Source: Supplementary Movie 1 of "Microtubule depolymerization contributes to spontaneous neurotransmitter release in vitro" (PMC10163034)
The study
The authors grow single rat superior cervical ganglion neurons (from newborn pups) on small collagen dots without glia, so that each neuron forms cholinergic synapses onto itself (autapses). They ask how microtubules behave near these synapses and whether microtubule assembly and disassembly matter for transmission.

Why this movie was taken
It is part of the basic description of untreated neurons, with no drug or protein added to disturb microtubules. A lentivirus makes the neuron express EB3-tdTomato, shown in grey; EB3 binds the plus ends of growing microtubules, where it can appear as short bright streaks called comets. Single view of one confocal plane at the periphery of the cell body, after an opening title card. Frames were taken at 0.8 Hz (about 1.25 s apart), 126 s in total. Any white arrows were added by the authors for axonal comets, green arrows for locations around the cell body. No scale bar is visible in the frames checked; the original sampling was 22.7 pixels per µm, but the movie may be resized.

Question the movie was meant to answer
Are there growing microtubule ends along the neurites and around the cell body, and if so where are they and how do they behave over time?

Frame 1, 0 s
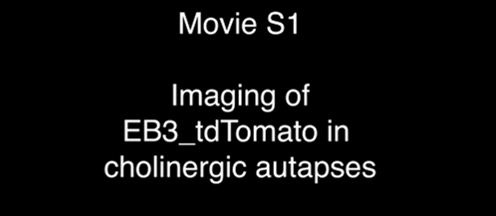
The system is a single sympathetic neuron from the rat superior cervical ganglion, grown alone without glia, so its axon has no partner but its own cell body and dendrites and forms cholinergic synapses back onto itself. Microtubules in such a cell carry vesicle precursors and organelles toward the terminals. In other neurons, axonal microtubules point their plus ends mostly away from the soma, whereas dendrites contain mixed orientations. Each plus end alternates between growth and shrinkage as GTP-tubulin is added, hydrolysed and lost. EB3 recognises the nucleotide-dependent lattice just behind a growing tip and leaves as that lattice matures, so an EB3-tdTomato comet reports assembly; a paused or shrinking end loses its comet, and stable microtubules are largely unmarked.

The movie asks whether ends are growing in the neurites and at the cell body's edge, where autaptic boutons probably lie, and whether they run along tracks or recur at fixed places. EB3 alone will not identify a synapse, and a comet that vanishes could have stopped growing or left the confocal plane.

The neuron's state cannot yet be judged: this frame is only the title card, naming EB3-tdTomato and cholinergic autapses, and its darkness says nothing about microtubule activity.

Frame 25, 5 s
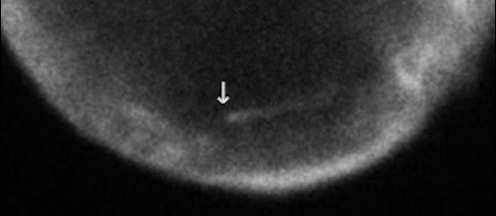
The neuron appears to be extending a microtubule just inside the margin of its cell body. EB3-tdTomato forms a thin streak that is brightest at one end and fades along a long tail, as expected when EB3 binds most densely behind a growing plus end and leaves the lattice as it ages. The brighter end probably leads, but one image cannot show direction or speed. The authors' white arrow marks this as an axonal comet, so the streak probably lies in an axon crossing the soma. The faint tail may be older lattice or unbound EB3 filling that axon.

EB3 is also abundant in a broad band under the soma's edge, with denser patches, while the interior is much dimmer, perhaps because the nucleus excludes the fusion protein. The band may combine soluble EB3 with crowded growing ends; whether the patches are dynamic needs later frames. The preceding frame was the title card, so no change can be measured yet.

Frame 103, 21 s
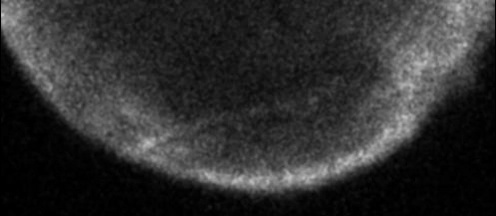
The neuron keeps one microtubule growing along a defined path. The EB3-tdTomato streak advances bright end first from the dim interior of the soma into the brighter peripheral cytoplasm, which confirms that this end is the growing plus end. The comet loses contrast at 15 to 18 s as it enters that cytoplasm, but its steady advance of about 0.24 µm/s leads straight to the bright focus there at 21 s, so this is very probably the same tip. The rate assumes the movie was not resized, which would make the soma a plausible 23 µm wide.

Behind it, the path stays faintly marked for about 15 s. In cultured tumour cells, EB3 decorates new lattice for only about 2 s (PMC8606533), so this residue favours unbound or weakly lattice-bound EB3 in a thin axon over a slowly decaying comet. The gently curving path fits an axon lying on the soma.

At the soma's edge, a bright front shifts about 2 µm along the margin from 13 to 20 s, the same way round as the axonal comet and at a similar speed. It is probably a plus end growing parallel to the membrane, although crowded EB3 makes a single tip hard to prove. On the side the comet came from, one dense patch becomes diffuse.

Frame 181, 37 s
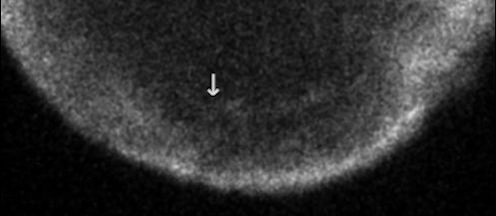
The neuron now shows microtubule assembly in two settings. Along the soma's edge, EB3-tdTomato brightens from about 25 s, forms a compact focus by 28 to 29 s and shifts steadily along the margin through 34 s, stretching into a short streak, then slows. This is best explained by a plus end growing parallel to the membrane; its continuous track makes several ends lighting up in sequence less likely. It averages about 0.24 µm/s, if the movie was not resized, and heads toward the side the axonal comets come from, opposite to their direction. Lying so close to the edge, it could be in the soma's own cortex or in an axon pressed against it.

At the rear of the axonal route, a short streak leaves the EB3-rich cytoplasm at about 27 s, moves less than 1 µm in the first comet's direction and fades by 36 s, probably a brief growth episode. Farther along, a faint EB3 patch appears at 34 to 37 s on or near the earlier path, and the authors mark it as axonal. The neuron is probably reusing that axon for another growing end, but its direction is not yet secure. The first comet's presumed tip is no longer distinguishable by 23 s; it may have stopped growing, left focus or merged into the background.

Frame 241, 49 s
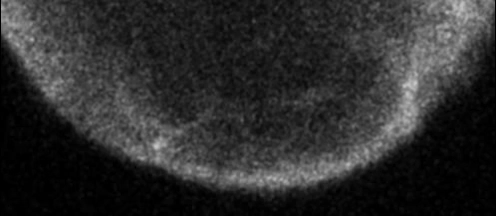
The neuron sends a second growing microtubule end out along the axonal path, now with a clear direction. The marked EB3-tdTomato patch sharpens into a comet by 41 s, and its bright front advances into the peripheral cytoplasm, reaching a compact focus near the soma's edge at 49 s. It travels the same way as the first comet, supporting repeated plus-end-out growth along one axon. Its average rate is about 0.27 µm/s, if the movie was not resized, close to the first comet's and without a clear pause. A fading trail remains behind it, while a fainter segment farther back hardly moves, probably unbound EB3 filling the same axon.

At the soma's edge near the far end of this route, a weak focus shifts about 1 µm along the margin from 36 to 43 s, again away from the side the axonal comets start from, probably another end growing parallel to the membrane. On the opposite side of the soma's edge, the earlier streak loses its shape, and EB3 concentrates farther inward from 41 s, then lengthens into a band. It persists without steady travel, so several overlapping ends or a cytoplasmic fold fit better than one comet.

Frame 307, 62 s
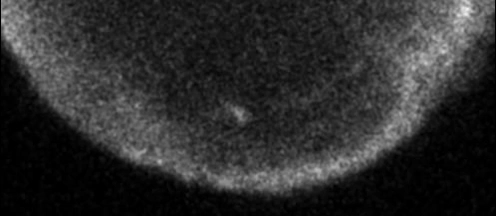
The neuron ends its second visible axonal run and assembles microtubule at another site in the interior. The second comet's compact focus near the soma's edge spreads by 51 s and is indistinguishable by 56 s, so that plus end probably stopped growing, left the plane or merged with the EB3-rich cytoplasm, much like the first.

A new EB3-tdTomato focus emerges close to the old path at 53 s, brightens by 58 s and stretches into a short comet by 62 s. It moves obliquely toward the soma's edge and slightly back toward the side the axonal comets come from, at only 0.07 to 0.1 µm/s if the movie was not resized, about a third of their speed. It may be a plus end in another process crossing the soma, or one growing steeply through the plane so that little of its advance shows. A slow or partly paused end is also possible.

At the soma's edge, another focus appears by 51 s and drifts only about half a micrometre along the margin, fitting one slow end or repeated growth at one site. The opposite band becomes diffuse, which makes a fixed cytoplasmic fold less likely, though a focus shift remains possible.

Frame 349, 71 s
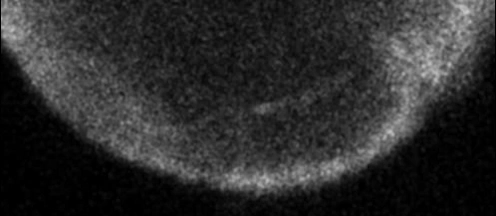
The neuron ends one run of microtubule assembly in its interior and begins another on the axonal path. The oblique comet barely advances after 62 s, dims by 67 s and is indistinguishable by 70 s. EB3 loss without much travel fits a stalled plus end whose cap matured, probably before shrinkage, though a steeply growing end leaving focus would look similar. At 68 s a thin, straight EB3-tdTomato thread runs from its last position toward the soma's edge. A thread about 2 µm long appearing within one frame cannot be growth at the speeds seen here, so a filament or process probably passed briefly through focus.

Beside it, a faint patch that the authors mark as axonal from 66 s sharpens by 71 s into a comet with a long, weak tail. Its bright end faces the same way as the earlier axonal comets, suggesting a third plus end using this route, but its displacement is still too small to prove direction.

At the soma's edge, a focus flares at 65 s and broadens nearly in place, while a nearby inner streak contracts to a spot by 68 to 70 s and disperses by 71 s. Several short-lived growth episodes clustering there is the likeliest reading; ends crossing the plane remain possible.

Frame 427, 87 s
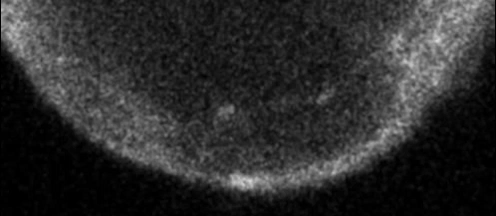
The neuron drives a third plus end out along the axonal path, then that end slows sharply. The EB3-tdTomato comet advances bright end first until about 79 s, confirming the direction suspected earlier, at roughly 0.15 µm/s if the movie was not resized, slower than the first two comets. From 79 to 87 s its signal creeps at under a third of that rate, yet it stays bright. A fully paused end should lose EB3 within seconds. The signal spreads across the path at 82 s and is sharp again at 83 s slightly to one side, so a second end arriving there, or growth tilted through the confocal plane, fits better than one paused tip. The faint trail behind it fades by 84 s.

A separate EB3 focus appears farther back, on or near the same path, by 87 s. It is probably a fourth end using this axon, but its movement is not yet visible.

At the soma's edge, EB3 concentrates at 72 to 76 s, weakens, then brightens again by 87 s about 0.8 µm along the margin. This supports repeated assembly in one cortical region, though a single slow end is possible. Elsewhere along the edge, the patches change without a tip that can be followed.

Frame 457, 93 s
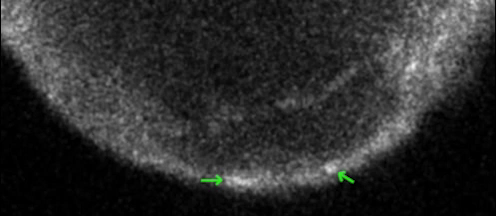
The neuron sends a fourth plus end along the axonal path, now with a clear direction. The EB3-tdTomato focus seen at 87 s runs the same way as the earlier comets at roughly 0.2 µm/s, if the movie was not resized, and becomes fainter and longer by 92 to 93 s. A separate segment appears farther back at 90 s and its front advances along the same line, so a fifth end is probably following. Closely spaced ends suggest a bundle of microtubules sharing one polarity, although part of the trail may be unbound EB3. The third comet dims from 89 to 90 s and is only a diffuse patch by 93 s, consistent with its growth ending or its tip leaving focus.

At the soma's edge, one EB3 focus persists while changing shape, and a second sharpens by 92 s with little travel. The authors mark both. Ends growing slowly or in succession at fixed cortical sites fit best, but EB3 alone cannot show that these are synapses.

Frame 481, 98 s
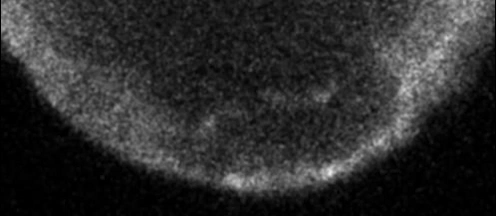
The neuron keeps microtubules assembling at two nearly fixed sites on the soma's edge, while growth along the axonal path becomes slower and patchy. Both EB3-tdTomato foci stay within a fraction of a micrometre of where they were. The focus nearer the axonal comets' origin strengthens from 93 s and is still strong at 98 s; the other peaks at 95 to 97 s, alternating between a compact spot and a short band, and weakens by 98 s. Because EB3 normally leaves ageing lattice within seconds, this persistence needs continued or repeated assembly, probably by slow, tilted or successive ends caught at the cortex. Why growth stays there is unclear.

On the axonal path, the fourth comet fades almost in place by 95 s, as expected if its end stopped growing or left focus. The presumed fifth advances nearly 1 µm by 96 s, if the movie was not resized, then hardly moves, rounding up and brightening by 98 s, so it may be slowing or turning through the plane. About 0.7 µm beyond where the third comet faded, a faint patch from 95 s sharpens into a spot at 98 s. It is probably the third end growing on or rescued, or a new end; the fourth would have needed several times its earlier speed to reach it.

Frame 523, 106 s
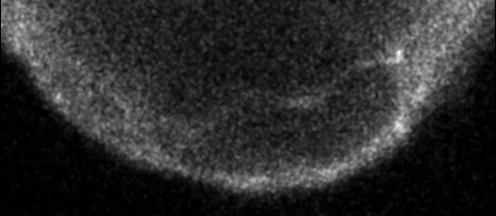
The neuron restarts growth on the axonal path. The presumed fifth plus end hardly advances from 99 to 101 s, then its EB3-tdTomato comet elongates and creeps forward through 106 s in the usual direction, averaging a little under 0.2 µm/s if the movie was not resized. This favours a temporary slowdown over the permanent stall or turn considered earlier. Ahead of it, the spot beyond the third comet's end also moves forward slowly, about half a micrometre by 104 s, and is diffuse by 105 s, fitting a brief rescued or newly grown end. By 104 s a faint thread links the two comets and runs back to the EB3-rich cytoplasm, supporting one continuous axon or bundle.

At that rear end, a bright focus appears at 106 s. It may be another end entering the path, but its direction cannot be read yet.

At the soma's edge, the two persistent sites weaken by 106 s, the one nearer the comets' origin last, while EB3 concentrates farther along the margin, toward the comets' origin, at 104 and 106 s. Cortical assembly probably shifts between sites rather than staying fixed.

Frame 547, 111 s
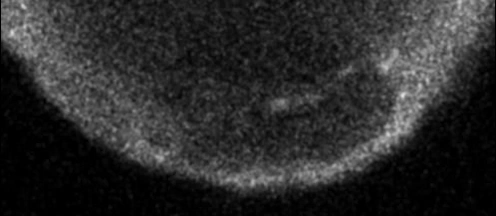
The neuron keeps the fifth plus end growing along the axonal path and probably loads another behind it. The fifth EB3-tdTomato comet advances in the usual direction at roughly 0.17 µm/s, if the movie was not resized. By 111 s its leading end is compact and bright with a weak tail. Its continued slow run strengthens the case for a temporary slowdown earlier.

At the rear of the path, the focus seen at 106 s becomes diffuse, then forms a short oblique streak by 111 s, brighter at the end that has shifted toward the path. It is probably a sixth end entering the axon, though neighbouring ends lighting up in turn could look similar. A faint segment between the two also shifts forward, hinting at another end in the same bundle.

At the soma's edge, the focus nearest the comets' origin persists to about 110 s while spreading out, and EB3 concentrates on the opposite side by 111 s, consistent with cortical assembly switching between sites.

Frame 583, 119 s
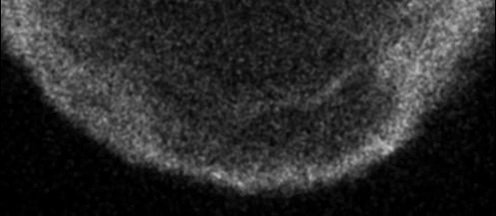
The neuron slows and then largely loses the fifth axonal comet, while microtubule assembly continues farther back on the same path. The fifth EB3-tdTomato comet advances by roughly 0.5 µm until 114 s, if the movie was not resized, then only creeps a similar distance. It thins by 116 to 117 s and leaves only a weak trace by 119 s, so its plus end probably slowed or stopped, though drift out of focus remains possible.

Behind it, the following segment brightens at 114 s and stays nearly in place, then becomes a longer, smooth line along the curved path by 119 s. Slow or successive ends in one bundle could produce this. The oblique streak expected to enter the axon instead disperses by 113 s, so a sixth end is not confirmed.

At the soma's edge on the comets' origin side, a focus holds its place from 115 to 117 s, and EB3 is then brightest about 1 µm along the margin by 119 s. That jump is faster than any growth followed in this neuron, so neighbouring ends lighting up in turn fit better than one end growing parallel to the membrane.

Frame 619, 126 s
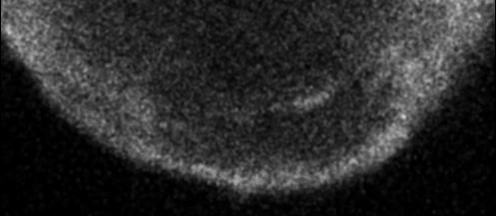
The neuron sends another plus end along the axonal path as the recording closes. The smooth EB3-tdTomato line seen at 119 s gains a bright front at 120 s, which advances in the usual direction at roughly 0.15 to 0.2 µm/s, if the movie was not resized, and is brightest at 124 to 125 s. The line was therefore probably an early or partly focused comet rather than only slow, successive ends. A tail of a few micrometres reaches back to the EB3-rich cytoplasm at 122 s but clears by 125 to 126 s. That is too long for one maturing cap at this speed, so other ends, or EB3 in the axon briefly in focus, probably contributed. A faint segment ahead, clearest at 122 s, lies where the fifth end would be if it kept creeping forward; another end is also possible.

At the soma's edge, the bright region on the comets' origin side disperses by about 121 s, and a small focus there at 126 s is too brief to interpret. Farther round, a weaker focus shifts nearly 1 µm along the margin by 126 s, away from that side, probably an end growing parallel to the membrane.

Across the movie, the neuron repeatedly grows plus ends one way along one axonal route, whereas at the edge some foci stay almost still and others appear to travel in either direction. No synapses are identified here.

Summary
This isolated sympathetic neuron keeps part of its microtubule network assembling. EB3-tdTomato binds the young lattice behind growing plus ends and is lost as that lattice matures, so each comet reports an episode of growth. Along the route marked as axonal, plus ends run one way at 5–22, 37–50 and 66–88 s, with a brief episode at the route's rear at 27–36 s. More closely spaced ends follow from 87 to 119 s, and another advances from 120 to 126 s. Average rates are roughly 0.15–0.27 µm/s if the movie was not resized (the soma would then be about 23 µm wide), with slowdowns to about 0.04 µm/s and at least one apparent restart (101–106 s). These are ordinary speeds for a growing plus end, although EB3 comets in regenerating sensory axons were slower, about 0.09 µm/s (PMC12876149). Comets then fade, probably because growth stops, though ends leaving focus would look the same. Shared direction and overlapping runs suggest a uniformly oriented bundle.

In the soma's periphery, assembly takes two forms. Some EB3 foci stay nearly in place for 10 s or more, notably at 72–100 and 91–103 s, then weaken while others appear elsewhere. Others appear to travel along the margin: most clearly at 25–37 s, toward the side the axonal comets come from, and less securely the other way at 13–20, 36–43 and 119–126 s. Image noise about doubles while overall brightness stays level, probably bleaching offset by display rescaling, so slow brightness trends should not be read as changes in assembly.

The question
Partly answered. Growing ends are clear along one route in the soma region: comets advance the same way at 5–22, 39–50, 67–79, 87–94, 90–117 and 120–126 s. Calling that route axonal rests on the authors' arrows, because no axonal marker is shown. Around the cell body, EB3 foci flare, persist for seconds and shift between sites, two of them marked by the authors at 93–97 s. This supports local, transient and recurring assembly, and travel in both directions hints at mixed orientations there. Crowding, bright diffuse EB3 and a single plane prevent most individual tips from being followed. The movie cannot show whether these sites are synaptic, how stable microtubules are arranged, or directly when ends shrink.

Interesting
The neuron may have slowed and rescued one end on the axonal route. The third comet slows at 79–88 s, and EB3 reappears about 0.7 µm farther on at 95–98 s. The first two comets pass the same stretch at full speed, which argues against a fixed barrier. Confidence is low to moderate; dual-colour tubulin and EB3 imaging in volumes could separate rescue from new ends or tilted growth.

An oblique end at 53–68 s grows at under 0.1 µm/s, off the shared route and toward the soma's edge, and a thin thread briefly spans the gap to the edge at 68 s. It could be dendritic, somatic or steeply tilted. Confidence in the different path is moderate, in its cause low; axonal and dendritic markers with three-dimensional tracking would distinguish these.

The marked route crosses the EB3-poor interior, probably the nuclear region. An axon may pass over or under the nucleus, but perinuclear somatic microtubules could look similar. Confidence is low; nuclear, membrane and axonal labels in a z-stack would decide.

